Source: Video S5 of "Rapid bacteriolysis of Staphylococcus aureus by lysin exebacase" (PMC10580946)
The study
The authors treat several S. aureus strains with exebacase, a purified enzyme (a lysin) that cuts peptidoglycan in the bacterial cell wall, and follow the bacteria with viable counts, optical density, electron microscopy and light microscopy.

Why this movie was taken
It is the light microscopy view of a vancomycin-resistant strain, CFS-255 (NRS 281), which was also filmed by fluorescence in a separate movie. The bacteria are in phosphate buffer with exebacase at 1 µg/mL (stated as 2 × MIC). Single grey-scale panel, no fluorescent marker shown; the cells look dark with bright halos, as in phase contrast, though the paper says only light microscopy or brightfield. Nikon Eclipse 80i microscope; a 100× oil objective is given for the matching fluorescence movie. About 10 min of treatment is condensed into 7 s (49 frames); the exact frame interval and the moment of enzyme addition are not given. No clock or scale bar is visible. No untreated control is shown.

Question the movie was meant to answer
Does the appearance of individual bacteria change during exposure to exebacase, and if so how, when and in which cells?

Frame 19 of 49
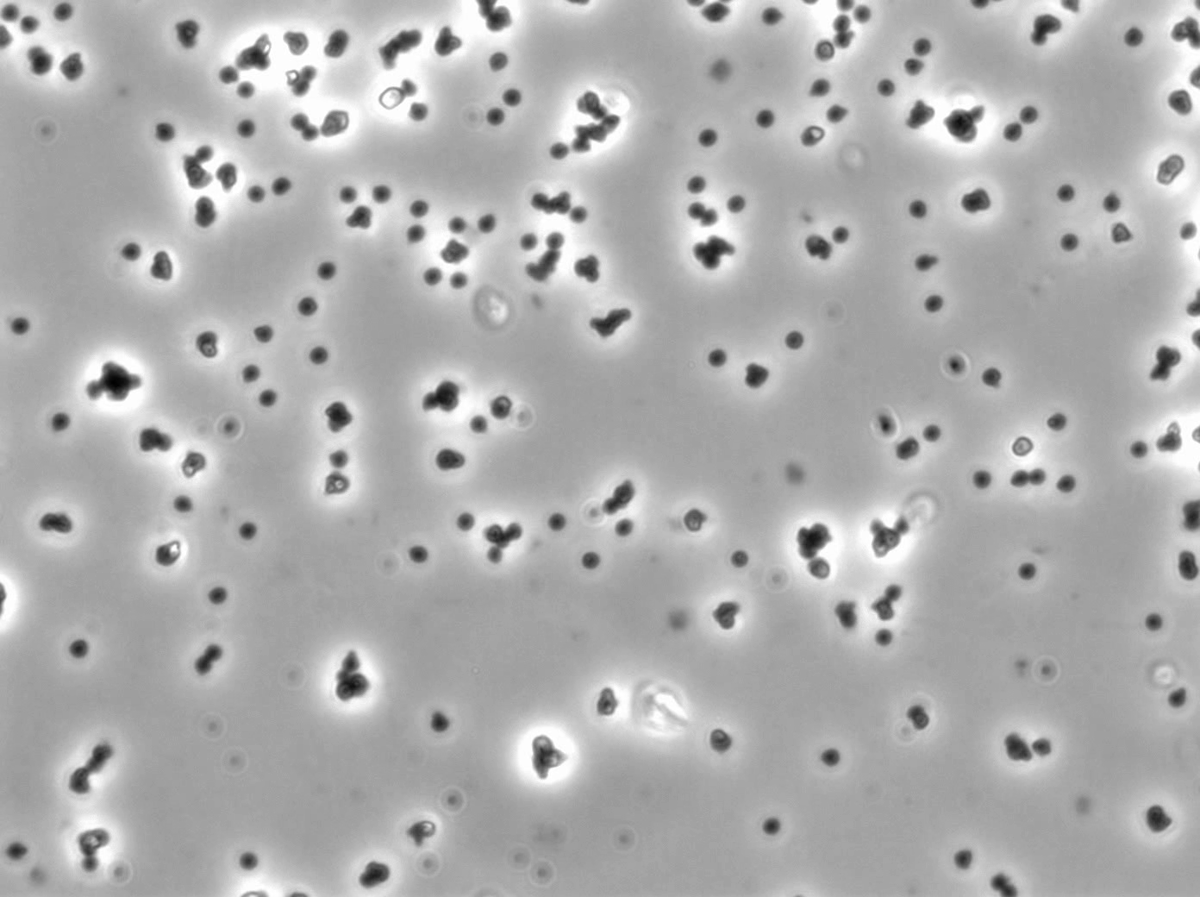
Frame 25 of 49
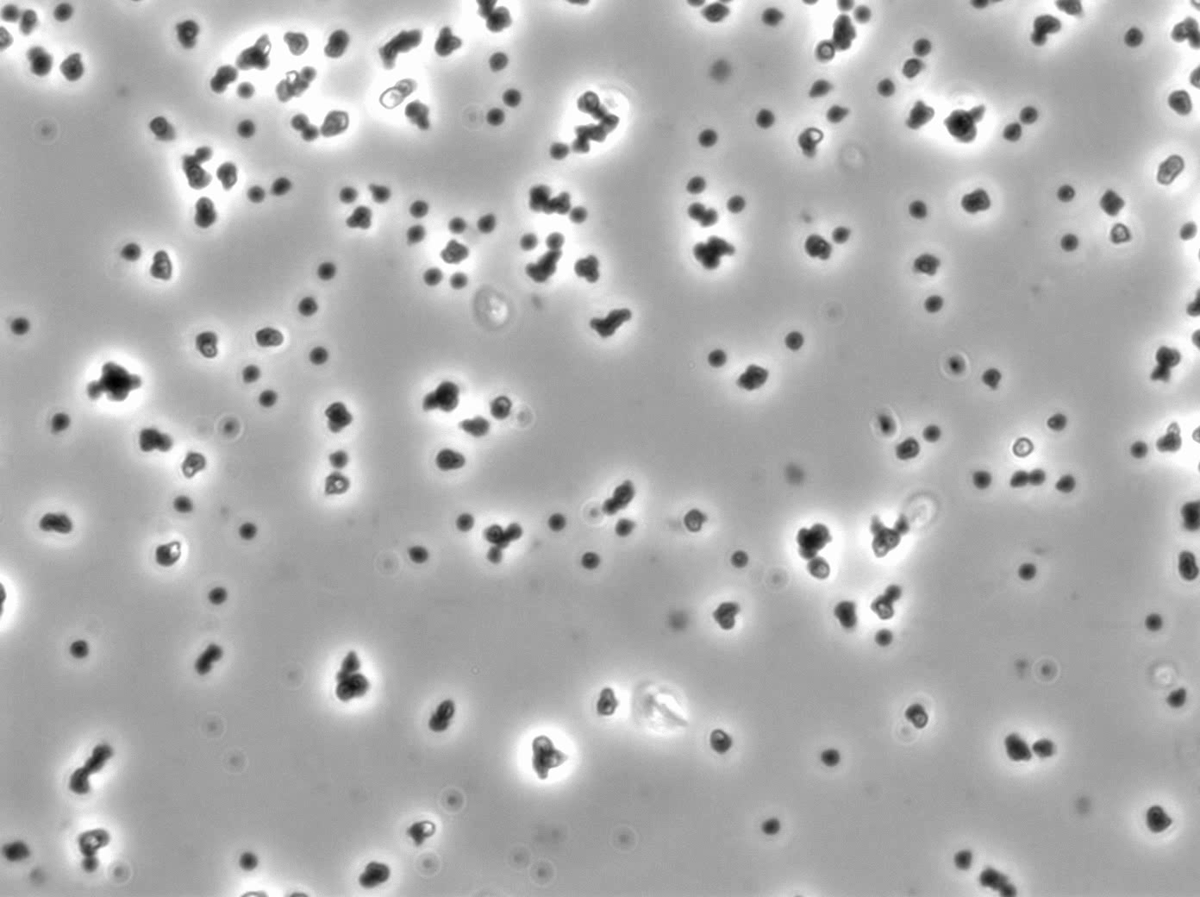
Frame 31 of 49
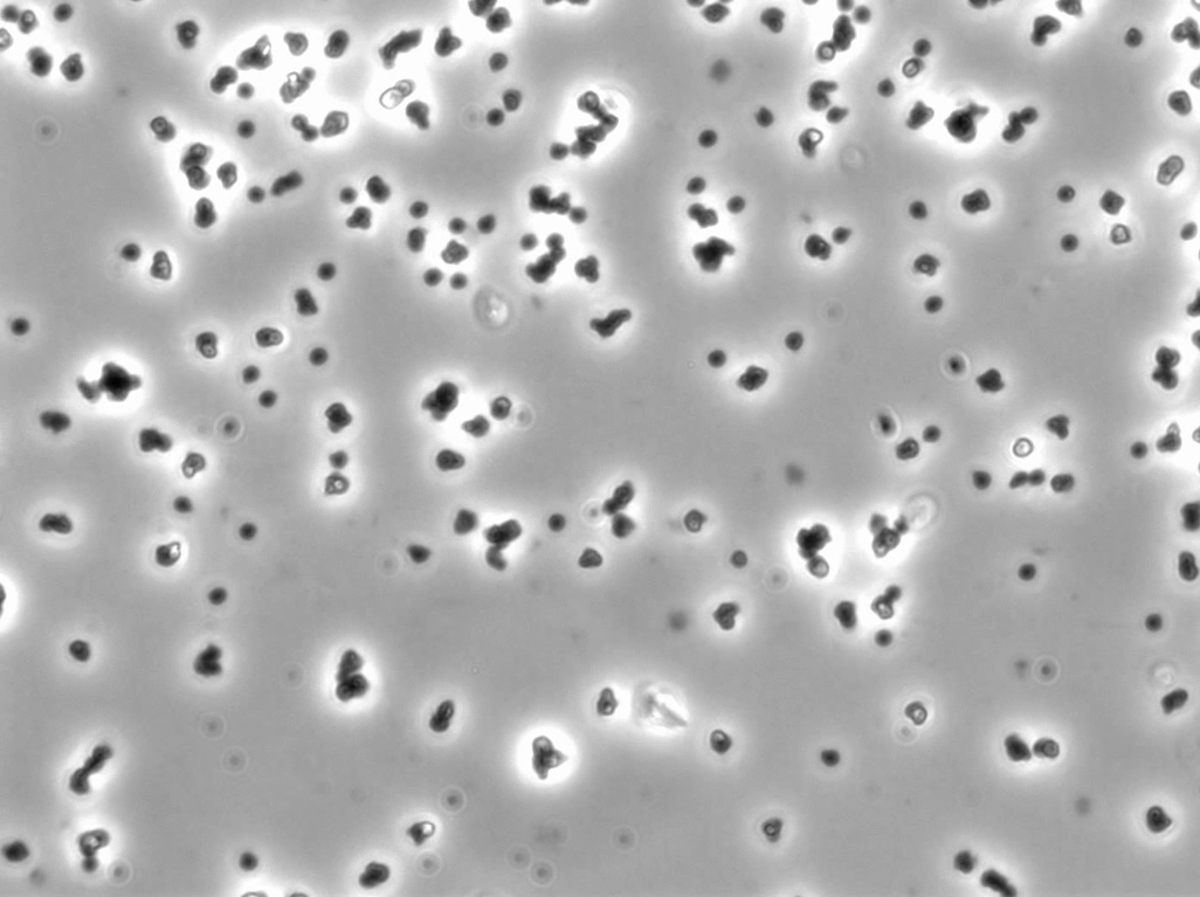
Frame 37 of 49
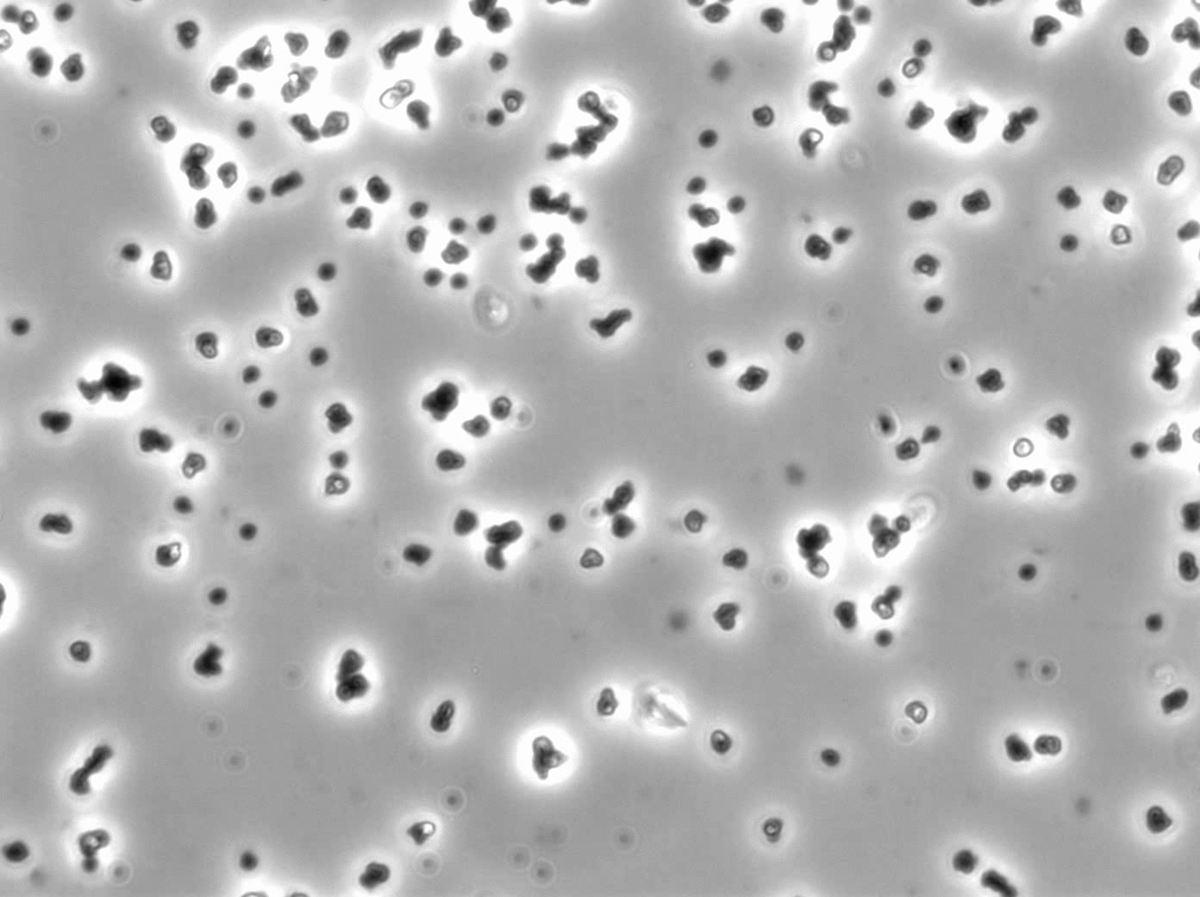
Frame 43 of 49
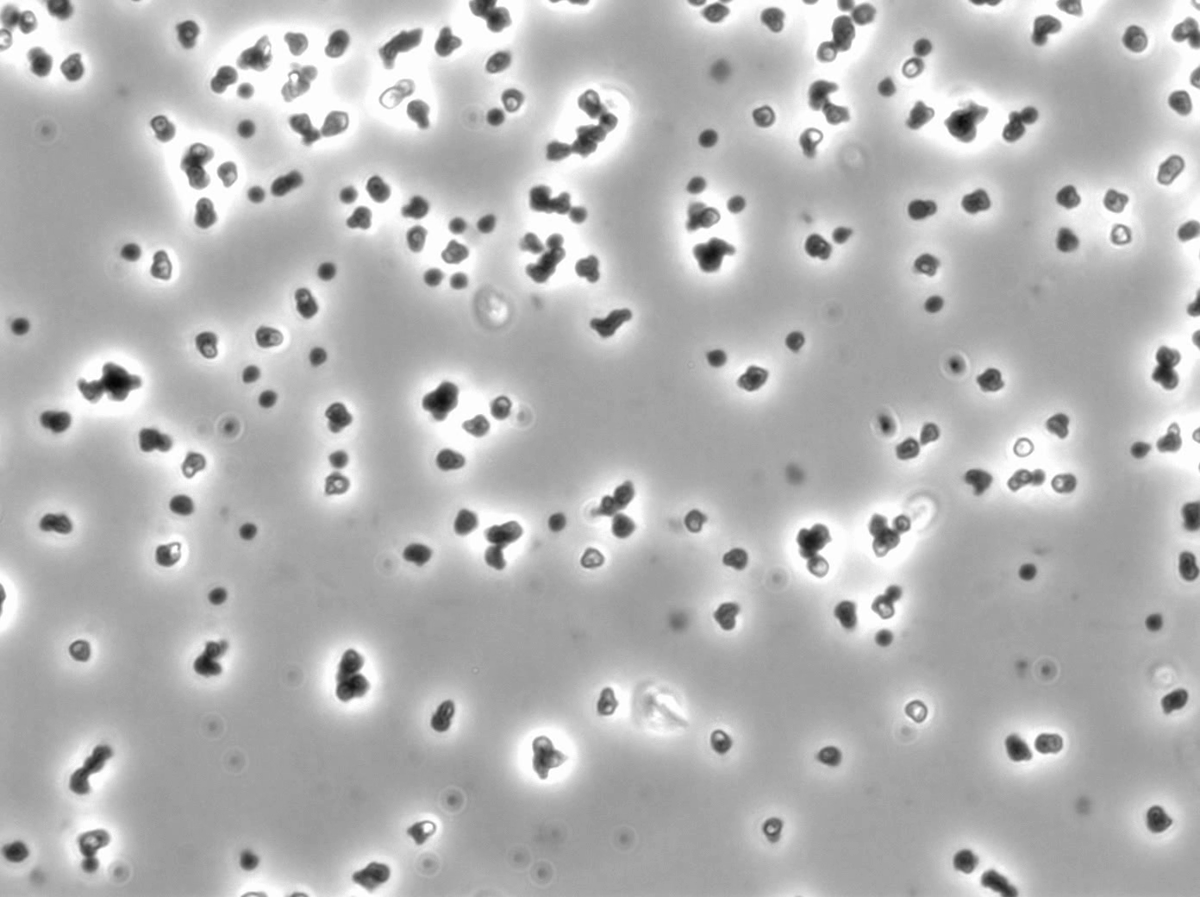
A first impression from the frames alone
One coccus can extrude in two or three directions within one or two frame intervals, which a single pressure-relieving hole does not easily explain. Seen: a slightly pointed coccus becomes a spindle with two opposite tips between frames 19 and 20, another does so by frame 24, and a third goes from pointed at frame 44 to three-lobed at frame 46, after which its shape barely changes. Inference: if the first breach relieved turgor, later holes should rarely push out lobes, so several sites probably opened almost together. Possible causes are a crack running round the septum or along older division planes, which S. aureus places at right angles in successive divisions, or tearing that spreads from one site. A pair that looks like one coccus is the simplest alternative. This makes the notes' single weak-site model incomplete and could make lobe directions a readout of wall architecture.

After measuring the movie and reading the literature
Two-ended lysing cocci often form in sequence
In this one film of exebacase-treated Staphylococcus aureus, most measured single cells pushed out one sudden lobe, usually near a spot already bulging, and two of the three cells singled out as two-ended combine an older slow bulge with a later burst elsewhere rather than two simultaneous bursts.

The key tests of cause could not be run: there is no wall or membrane label, no fast imaging, no untreated microscopy control, and no second film with outlines. What follows rests on one field.

The first reader saw single cocci gain two or three projections within one or two frames and proposed nearly simultaneous openings. The projections are real: drift is under 2 px, edge noise 0.13 px, and the detector finds nothing in 55 sham tests.

The timing differs from that account. Cell A has a left tip from about frame 13 and gains a separate right lobe at frame 20. Cell B grows a lower-right tip over frames 17-22 and bursts to the left at frame 23. These are sequential. Cell C supports the reader better: a slow lower-left tip, a right lobe at frame 44, and two more projections in the next interval. The interval, possibly near 12 s, cannot establish simultaneity.

Of 58 abrupt events, 48 gained one lobe and 9 two. Among 36 cells with a persistent earlier tip, the largest lobe was within 90 degrees of it in 29 and on the far side in 7 (permutation p 0.0002). Step directions are more spread (p 0.006), and in 21 cells that began round and whose tip had grown, step direction alone no longer differs from chance (p 0.10), while final-lobe direction does (p 0.005); 5 of those 21 are far-side. The far-side share drops to 1 of 9 at the strictest tip size, so it is a small minority, loosely estimated.

The inferred reading is that a local lesion bulges without emptying the cell, and the wall later fails abruptly, usually nearby. This weakens the premise that a first breach must release turgor, and so the need for simultaneous openings. A septum hidden inside a round cell is the strongest rival. Visible pairs are unlikely because A, B and C began round and of ordinary size. Division-plane angles are untested.

The paper reports localized wall expansion with likely extrusion in this movie, without lobe number, order or direction in the passages read. Staged endolysin protrusion is known in Listeria and Enterococcus, and several holes per cell in B. subtilis; two S. aureus papers could not be opened. What remains new is the order and relative direction of slow tip and burst, a modest new case of a known kind.

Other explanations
1. Several near-simultaneous openings or a running crack (first reader). For: C gains two lobes in one interval; 9 of 58 steps show two, e.g. cells 44 (85 deg apart) and 54 (145 deg), though both already had a tip of 1.9 and 1.6 px. Against: A and B are sequential; 48 of 58 gained one. The interval cannot separate simultaneous from sequential. About 10% as general account, 35% for C-like cells.
2. Unseparated pair or hidden septum, each half lysing once. For: exponential cells often carry septa (established knowledge). Against visible pairs: A, B and C had eccentricity 0.39, 0.33, 0.34 in frame 1 and areas 223, 193, 233 px against a median of 237.5. A septum inside a round cell cannot be tested here. About 30%.
3. One lobe that folds, or a three-dimensional lobe seen in projection. For: some lobes overlie the body. Against: it does not explain the earlier tip at another angle. About 15%.
4. Rocking or displacement. In A the tip lost about 0.7 px while the opposite side gained 8 px; tips in far-side cells changed by -0.8 to +0.1 px. Slight displacement is possible but too small. Under 5%.
5. Codec or focus artefact: sham 0 of 55; lobes persist. Under 3%.

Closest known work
Nearest opened: PMC9981463 (passages): endolysin on Listeria and Enterococcus; puncture and small protrusion, then turgor-driven filling; lesions mostly polar in Listeria, no site preference in Enterococcus. Same staged process; species and osmoprotection differ, and no tip-to-burst angle in the passages read.
PMC5589764 (passages opened): B. subtilis prophage endolysin; 'frequently one or several holes', 40-200 nm, generally with membrane expulsion. So multiple openings in one cell are known; there by static tomography in a rod.
PMC3565739 (passages opened): critical hole size theory with S. aureus ClyS hole sizes; no multi-lobe timing in the passages read.
PMC10580946 (opened): source paper, see above.
PMC2849374 and PMC2593208 (S. aureus with ClyS; lysostaphin AFM) could not be opened and may hold closer images. PMC12607732: abstract only.
Left as new: the order and relative direction of slow tip and abrupt lobe in S. aureus under exebacase, in one film.

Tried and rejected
A fixed-threshold outline shrank in bright halos; replaced by a local threshold. My montage impression that bursts go systematically opposite the early tip was rejected: the bias is toward the tip. Far-side cells were re-tested for persistence and roundness: cells 6 and 50 failed the stricter round/grown filter (6 was already lobed in frame 1); 1, 21, 26, 30 (A) and 31 passed; B (39) passed by eye but failed the persistence count. Cells 1 and 31 also seem to show a small nub near the burst side one frame before, so a brief second precursor is possible. Lobe-to-lobe angles (85, 110, 120, 145 deg and others) show no clear 90 or 180 deg rule, too few to test.

